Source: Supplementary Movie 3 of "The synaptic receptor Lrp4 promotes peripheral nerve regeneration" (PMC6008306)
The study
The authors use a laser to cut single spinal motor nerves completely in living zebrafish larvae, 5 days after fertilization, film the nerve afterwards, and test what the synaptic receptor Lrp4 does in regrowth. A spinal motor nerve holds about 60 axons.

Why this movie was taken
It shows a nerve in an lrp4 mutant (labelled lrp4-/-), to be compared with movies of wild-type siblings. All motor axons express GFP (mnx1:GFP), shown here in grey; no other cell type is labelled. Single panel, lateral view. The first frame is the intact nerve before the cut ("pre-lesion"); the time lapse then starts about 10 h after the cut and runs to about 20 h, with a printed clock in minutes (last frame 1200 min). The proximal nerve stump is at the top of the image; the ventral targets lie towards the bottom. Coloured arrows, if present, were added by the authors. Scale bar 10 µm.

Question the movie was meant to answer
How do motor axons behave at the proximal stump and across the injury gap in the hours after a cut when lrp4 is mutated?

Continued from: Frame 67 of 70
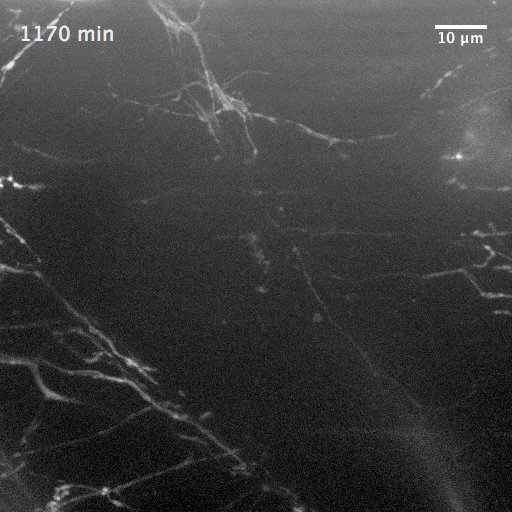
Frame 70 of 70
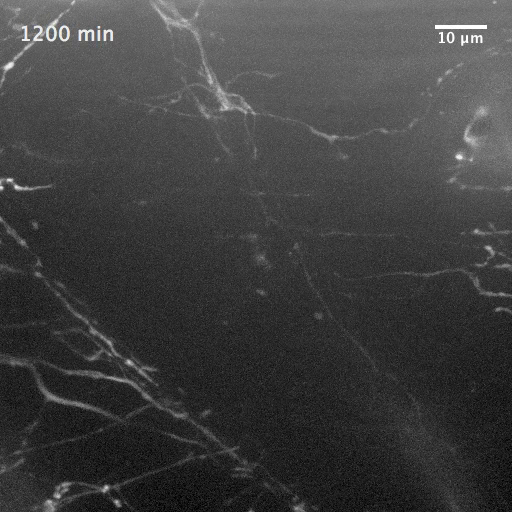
The stump's axons end the recording still divided between two routes, and the lateral axon has gone further astray. Its shaft extends about 5 µm, mostly by 1180 to 1190 min, and bends back dorsally. By 1200 min it lines up with a beaded process in the neighbouring territory, with only faint gaps between them. The axon may be tracking that process, or the beads may belong to its own, previously hidden far end.

On the ventral route, the web's two sprouts point down the old path without clear advance. A faint thread beyond them again approaches the established process, supporting a crossing, although its far end dims rather than advancing.

A neighbour's branch links up with a segment already present, so focus probably explains its apparent growth.

By 20 h, then, axons grow and at least one has probably crossed without Lrp4, but few retrace the old path. Whether Lrp4 loss causes this sparse, partly misdirected regrowth requires the wild-type siblings.

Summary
About 60 motor axons run from the spinal cord through this intact lrp4 mutant nerve to ventral muscle. By 570 min after the cut, the detached axons have broken up and mostly been cleared, which fits Wallerian degeneration. The proximal stump survives and its axons form a tangled web of sprouts. From 570 to about 690 min, a lone pioneer axon far down the old path advances about 15 µm per hour until its tip leaves view. Its thin shaft stays visible there until about 850 min, then beads and breaks up by 880 min. Between 730 and 900 min the stump sprouts extend, branch and prune with little net gain, and their continuity with the web becomes visible. From about 880 min, a fine process on the pioneer's track can be traced from web to ventral path, almost without a break at 1150 to 1160 min, probably revealed by focus rather than newly grown. From 970 min one axon commits laterally and by 1200 min lines up with beaded processes in neighbouring territory. The ventral route remains sparse and no thick nerve re-forms.

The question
Without Lrp4, a pioneer axon can regrow: one is already far down the old path when the time lapse starts and keeps advancing (frames 7 to 19), and a process on its track is later traced back almost to the stump (frames 38 to 47, 65 and 66). The other stump axons stay alive and form growth cone-like endings, but repeatedly extend and withdraw near the stump, and one extends off the path (frames 47 to 70). No growing tip is seen following the pioneer. In the wild-type sibling movie, by contrast, later axons advance along the pioneer's shaft and several strands re-form. That sibling nerve also keeps a long branch leaving the stump sideways, so off-path growth alone does not mark the mutant. The contrast suggests that Lrp4 matters more for follower axons than for the pioneer. Focus changes prevent a reliable count of crossing axons, and one nerve of each genotype cannot establish the cause.

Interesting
First, the pioneer was already about 70 µm from the stump at 570 min. At its later speed it would have set out near 5 h, after cut motor axons normally begin to fragment (151 to 210 min, PMC7957880) but well before the wild-type sibling's pioneer, at about 11 h. Early crossers may differ from late sprouts, or start times may simply vary between nerves. I am moderately unsure, because the start was not filmed. Sparse labelling of single neurons, with deep stacks from the time of the cut, would test this.

Second, the pioneer's ventral shaft beads and falls into pieces at 860 to 880 min while debris nearby stays equally bright. The breakup is clear, the reason is not: this stretch could have lost its cell body connection, or been pruned, and a second process takes a similar course soon after. If stable shafts need Lrp4, regrown axons would break up more often in mutants; counting this in many nerves of both genotypes would tell.

Third, the lateral axon aligns with beaded processes in the neighbouring territory, so strays may fasciculate with intact axons or contact foreign muscle. Alignment is clear, contact is not. Two-colour labelling of single axons, with synaptic markers, could distinguish these.

